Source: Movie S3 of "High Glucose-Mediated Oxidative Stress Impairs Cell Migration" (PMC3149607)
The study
The authors culture several fibroblast-type cells and CHO.K1 cells in low (5 mM) or high (25 mM) D-glucose, or in an osmotic control medium, and examine migration, protrusions, substrate adhesions, cell polarity and Rho GTPase activity.

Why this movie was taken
It is the control (low glucose) recording for the adhesion part of the work. A CHO.K1 cell kept in low glucose medium was transfected after 2 days with paxillin-GFP, which marks cell-substrate adhesions, and imaged 24 h later on a glass-bottomed dish coated with 2 µg/ml fibronectin. Imaging is by TIRF microscopy, which shows fluorescence close to the glass. Single greyscale panel; brighter means more paxillin-GFP signal near the substrate. Part of one cell is in view. The printed clock runs from 0 to 1179 s (about 20 min) over 195 frames, about 6 s apart. No scale bar is visible in the frames supplied. The authors used adhesion size and fluorescence intensity as their readouts.

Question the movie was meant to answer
How do paxillin-labelled adhesions and the cell edge behave over time in a cell cultured in low glucose?

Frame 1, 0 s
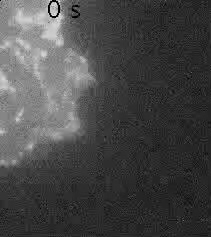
This CHO.K1 cell is gripping fibronectin through integrins, whose clustered tails recruit talin, vinculin and paxillin and so couple the substrate to actin. Paxillin is also a scaffold: in other migrating cells it brings in FAK and activators of Rac and Cdc42, linking adhesion to protrusion. Typically, Rac-driven actin polymerisation pushes a lamellipodium forward and small nascent adhesions form beneath it. Most of these disassemble within minutes, while some enlarge and elongate under myosin tension. The recording asks how quickly adhesions turn over and how the edge moves in 5 mM glucose, as the baseline for 25 mM.

At the start the cell is attached along a lobed free edge, with a blunt protrusion and a second lobe flanking a concave stretch. Paxillin-GFP is concentrated in small foci along this margin, consistent with young adhesions, and in a few larger or elongated patches further in that are probably more mature. The broadest patch, along the upper margin, could be merged adhesions or membrane pressed close to the glass. The diffuse signal between foci is probably unbound cytosolic paxillin within the thin TIRF layer. One frame cannot show whether either lobe is advancing or retracting.

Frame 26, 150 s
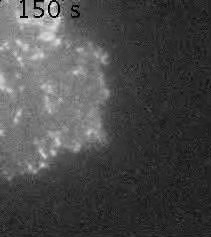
The cell is protruding along most of its free edge, probably by Rac- and Arp2/3-driven actin assembly, and is building new adhesions as it spreads. The upper lobe creeps forward throughout, while the lower lobe starts after about 50 s. Membrane fills the concave stretch between them, mostly between about 50 and 110 s, leaving a broader, straighter front. Paxillin follows unevenly: the advancing lower lobe carries a dense crowd of foci, whereas the upper lobe's margin is faint and almost free of foci at about 85-100 s before small ones return. Protrusion can therefore briefly lead adhesion, with fibronectin-bound integrins probably recruiting paxillin within tens of seconds of contact.

Behind the front, adhesions are being sorted. Along the lower margin, which also moves outward, a nearly continuous paxillin band strengthened, dimmed, then resolved into separate foci, a few slightly elongated. This suggests that some nascent adhesions disassembled while others were stabilised, probably under actomyosin pull. Much of the inner chain of foci has dispersed or rearranged, whereas the short streak deeper in the cell stayed in place, as expected of a mature, anchored adhesion. The broad upper patch also persists, which still does not distinguish merged adhesions from close membrane contact.

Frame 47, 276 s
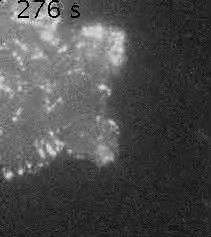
The cell now concentrates protrusion at its two corners while the edge between them stalls, so the straight front described at 150 s was temporary. The upper corner advances steadily and gains the most paxillin: separate foci appear there by about 170-190 s, then crowd into a bright band. That band shifts outward with the edge while signal dims behind it, suggesting young adhesions assemble at the tip and disassemble within a minute or so. Closer membrane contact may add to its broad glow. Paxillin may recruit Rac activators here, reinforcing local protrusion, but Rac is not imaged. The lower corner extends more modestly.

Along the stalled edge, a paxillin cluster strengthens after about 234 s. The lower margin scarcely moves, and its foci become brighter and more distinct, with a group of parallel, inward-pointing streaks at the bend, as expected if actomyosin tension is maturing them. The deeper streak still holds its place.

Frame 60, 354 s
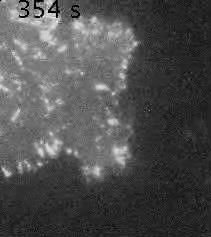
The cell resumes protrusion along the edge that had stalled, so the pause was brief, and it sorts its newest adhesions as it advances. At the upper corner, the broad paxillin band along the side fades by about 312 s as the edge moves outward. A row of small foci then lines the new margin down toward the stalled stretch, consistent with rapid disassembly behind the front and fresh integrin clustering at it. The cluster at the formerly stalled edge stays put while membrane passes it, and condenses into a single streak, probably as actomyosin pull aligns and matures it.

The lower corner first spreads downward with a diffuse paxillin glow. By about 330 s this has given way to two compact patches, one at the bottom and one on the outer side, which then brightens. Faint, paxillin-poor membrane extends beyond the foci between the corners, suggesting that protrusion precedes adhesion there. The parallel streaks at the bend of the lower margin stay anchored, but further from the corner the foci along that margin begin to slide inward as the edge draws back slightly.

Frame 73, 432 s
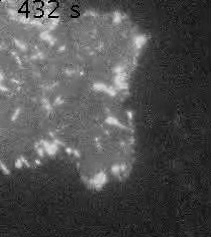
The cell keeps advancing at both corners while replacing diffuse or scattered young adhesions with fewer, larger ones. At the upper corner the patchy paxillin disperses as the margin moves outward, leaving strong foci at the top and tip. Just below, the row of small foci thickens after about 396 s into a large patch beside the earlier streak, which has itself lengthened toward the edge. Integrin clustering under actomyosin tension probably drives this growth.

Adhesion strength does not guarantee persistence. At the lower corner, the bottom patch fades by about 378 s as membrane spreads past it, and a compact adhesion then builds further out. The outer patch lengthens along the edge, then loses its upper part between about 408 and 420 s, so paxillin can leave within seconds.

Between the corners, one cluster extends a thin tail toward the edge and becomes a tapered streak, perhaps growing along an actin bundle. A small notch persists above it. The parallel streaks and the deeper streak remain anchored, but further back along the lower margin the edge retreats and its adhesions slide inward with it, probably pulled by actomyosin, so protrusion at the corners is paired with retraction on this side.

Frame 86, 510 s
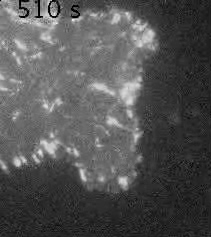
The cell fills in the notch between its corners and keeps replacing adhesions as the edge advances. Below the upper corner, the large paxillin patch is remodelled from one end: its upper arm disperses between about 468 and 498 s while its lower part expands outward and down to the small focus beyond the notch. This probably reflects disassembly behind the front alongside new integrin clustering beneath fresh membrane. The neighbouring streak stays in place, so it appears more firmly anchored.

At the upper tip, one compact adhesion gives way to a broad crowd of foci as membrane spreads around it, probably new assembly rather than the old adhesion sliding.

The lower corner turns over faster. Its strong bottom patch shrinks to a small focus by about 486 s, while a new patch builds on the outer side from about 468 s and a streak forms on the inner flank. Faint, ribbed membrane extends beyond them. The parallel streaks at the bend hold, but the rest of the lower margin keeps retreating, its adhesions sliding inward as elongated streaks rather than dispersing. The deeper streak now looks shorter and dimmer, so even this long-lived adhesion may be starting to disassemble.

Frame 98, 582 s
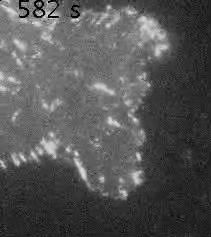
The cell dismantles its large paxillin patch below the upper corner as the margin moves past it. The patch breaks up gradually over about a minute, leaving scattered small foci that reach the new edge. The neighbouring streak barely changes, supporting the idea that it is the more firmly anchored. Disassembly here is therefore local and selective, perhaps because tension or paxillin phosphorylation differs between adhesions.

At the upper corner, paxillin gathers into an oblique band by about 546 s, but its inner end fades by 582 s while strong foci build at the advancing margin. The short stretch below advances little, so a concavity deepens there.

On the lower corner's inner flank, the short streak grows into a long adhesion parallel to the edge, as expected if a contractile actin bundle is reinforcing that side. At the opposite end, the older patch shrinks while new clusters form at the bottom and outer side. Between the corners, the tapered streak loses its tail but keeps its head.

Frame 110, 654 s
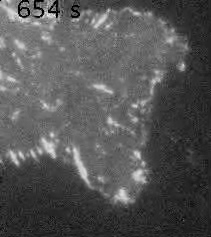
The cell pushes its upper corner outward faster than it adheres there, then swaps the old adhesion cluster for new contacts. By 594-606 s, faint, paxillin-poor membrane extends beyond the bright cluster, the clearest sign yet that protrusion leads adhesion. A lone focus appears near its outer limit at about 618 s and strengthens by 642 s, probably integrins engaging fresh fibronectin. Meanwhile the cluster disassembles from its inner side, leaving a few foci by 654 s.

The concavity below partly fills: its scattered foci give way to a thin paxillin line along the advancing margin. The neighbouring streak stays in place.

Other adhesions mature. Foci under the upper margin resolve into oblique streaks, one becoming prominent, as expected if actomyosin tension aligns them. The lower corner's inner-flank adhesion lengthens further, and the bottom foci build into a large patch after about 618 s while the edge there advances only slightly. Between the corners, the tapered streak regrows a thin tail, so its earlier loss was reversible.

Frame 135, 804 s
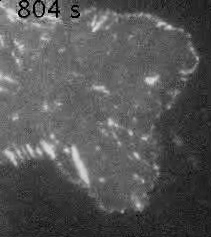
The cell is still spreading on a thinner layer of young contacts, while keeping a few strong anchors, but its leading tip halts partway through. At the upper corner, the crowded foci, including the lone one, give way to a fine paxillin line along the margin. Faint membrane leads this line at about 702 s, then carries its own paxillin rim by about 732-756 s, suggesting fast nascent assembly with little maturation. The tip stops at about 720 s, while the flank just below it keeps pushing outward, so protrusion has shifted round the corner.

In the concavity below, paxillin condenses into one compact adhesion that holds its place as membrane passes it after about 732 s. Between the corners, a short stretch of edge barely moves until about 750 s, leaving a notch as its neighbours advance, then refills past a focus that stays put. The tapered streak's tail ends in a new focus.

The lower corner's bottom patch splits from about 690 s and is gone by about 750 s; a compact replacement gathers toward the outer side, and that too dims by 804 s. The outer patch shrinks to small foci. The inner-flank adhesion thickens in place, yet membrane spreads beyond it from about 700-720 s, so this strong adhesion, probably under tension, does not prevent local protrusion.

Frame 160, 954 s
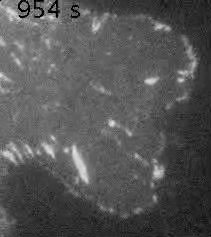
The cell slows at its leading margins and converts the thin paxillin rims into fewer, stronger adhesions. The lower corner shows the sequence best: its old bottom patch and scattered inner foci clear, while a fine chain of foci forms along the outer side by 852 s, brightens by 876 s, then condenses into one large patch by 906 s that keeps growing. The chain above it fades, so paxillin is probably concentrating where integrins cluster under tension as other nascent contacts disassemble. The bottom edge creeps outward on small, changing foci.

The upper tip is already still, but its rim stays fine until about 880 s and only then thickens into a band by about 940 s. The earlier "little maturation" there was thus a delay, and growth follows the halt by two to three minutes. The flank below spreads until about 900 s and leaves the underside of the old rim behind, where a pair of short inward-pointing streaks stands by about 852-864 s, probably aligned by actin pull.

The long-stable streak deeper behind this corner dims gradually and frays, so even it is losing paxillin. The compact adhesion nearer the edge and the inner-flank adhesion persist, as membrane fills the bend beside the latter. From about 880 s a second paxillin-bearing edge comes into view below the lower margin; whether it is a neighbour or part of this cell is unclear.

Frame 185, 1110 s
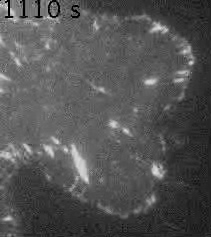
The cell has largely stopped advancing at its upper corner and is maturing the adhesions there. The paxillin band along the stalled tip breaks up from about 978 s, and by 1080-1110 s it has become separate short streaks pointing inward, while the pair just below the tip becomes clearly parallel. This is the pattern expected if actomyosin, pulling on radial actin bundles, elongates some contacts while paxillin leaves the gaps between them. The flank below the tip draws in slightly, consistent with tension outweighing protrusion, though neither is measured.

The lower corner also barely moves: its large outer patch persists, the scattered foci behind it fade, and foci along the outer bottom thicken after about 1056 s. Protrusion continues modestly at the bend, where a thin paxillin-lined fringe spreads beyond the unmoved inner-flank adhesion. Below the lower margin, the second paxillin-bearing edge expands, and its signal nearly fills the gap to this margin by 1110 s.

Between the corners, the tapered streak resolves into two separate adhesions. The deeper streak behind the upper corner shrinks to a faint focus by about 1030 s, then brightens again with thin tails, so its disassembly was partial and reversible.

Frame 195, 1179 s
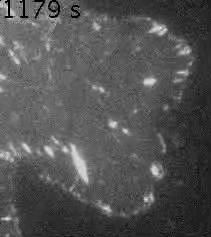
The cell ends the recording nearly stationary, consolidating marginal adhesions rather than advancing. Along the lower corner's bottom edge, the paxillin chain condenses into two stronger patches, one on each side, while the stretch between them dims. This is consistent with some contacts clustering integrins under tension as their neighbours disassemble. The large outer patch and inner-flank adhesion stay anchored. At the bend beside the latter, the looped foci fade and the fringe gains a more continuous paxillin-dotted margin, with only slight spreading.

The upper corner's inward-pointing streaks persist, but the parallel pair becomes unequal as its lower member dims, and the tip focus weakens, so stalling does not stop turnover. The deeper streak shortens into two foci, again suggesting partial remodelling.

Over 20 minutes, this low-glucose cell combined patchy protrusion, adhesions turning over within a minute or so, and a few long-lived anchors. One cell offers only a qualitative baseline for high glucose.

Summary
This CHO.K1 cell spreads by pushing membrane over fibronectin, gripping it through integrin adhesions that recruit paxillin, then dismantling most of these and reinforcing a few. Actin assembly and myosin-driven pull probably drive the two halves of this cycle, though neither is imaged.

From 0 to about 150 s the cell fills a concave stretch with new membrane and paxillin foci. Protrusion then concentrates at two corners, with a brief stall between them. From about 280 to 700 s both corners advance while clusters form, disperse and are replaced further out, often within a minute or so. Meanwhile, from about 240 to 700 s, the lower margin away from the lower corner retracts, its adhesions sliding inward rather than turning over. In other cells too, adhesions at protruding edges are more dynamic than those at retracting edges (PMC6686007).

The upper tip halts at about 720 s with a fine paxillin rim, while its flank advances until about 900 s. The rim thickens from about 880 s and has become separate, inward-pointing streaks by 1110 s. The lower corner ends with a few strong patches. The streaks at the bend and the inner-flank adhesion stay put, but the streak deep in the cell at 0 s shrinks to a focus by 804 s and is essentially gone by 1179 s.

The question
In low glucose, this cell's edge advances in local bursts, and most adhesions at advancing margins turn over as the edge passes, while a few stay fixed for many minutes and others slide with a retracting side. The bursts add up to steady net spreading until about 800 s, which slows to about half that rate until about 950 s and then nearly stops, as larger, more discrete adhesions form.

The movie answers the question partly. It shows the behaviour well, but for part of one cell, without measured lifetimes or a scale bar. Paxillin intensity also depends on expression, bleaching and distance from the glass, and the diffuse signal falls by about a third. It says nothing alone about high glucose.

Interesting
1. The inner-flank adhesion forms along the cell edge, thickens by 804 s, and stays put as a paxillin-dotted fringe spreads past it from about 700 s. A contractile bundle may anchor this side without blocking protrusion. The observation is firm, the mechanism a guess. Test: image actin and myosin II, then cut the bundle by laser.

2. The upper tip stops two to three minutes before its fine rim thickens and splits into streaks. Here stalling came first, so strong adhesion did not cause the halt; a lasting halt may instead allow maturation. The order is clear at this one tip, but the cause is not. In osteosarcoma cells adhesion growth needs myosin-driven actin flow more than high tension (PMC3726642). Test: correlate edge speed with paxillin and actin flow across cells, and inhibit ROCK or Rac acutely.

3. A second paxillin-bearing edge enters below the lower margin from about 880 s and nearly closes the gap by about 1110 s. It could be a neighbouring cell or another part of this one; contact might alter protrusion locally. Its arrival is clear, its identity unknown. Test: image a wider field with a membrane marker.

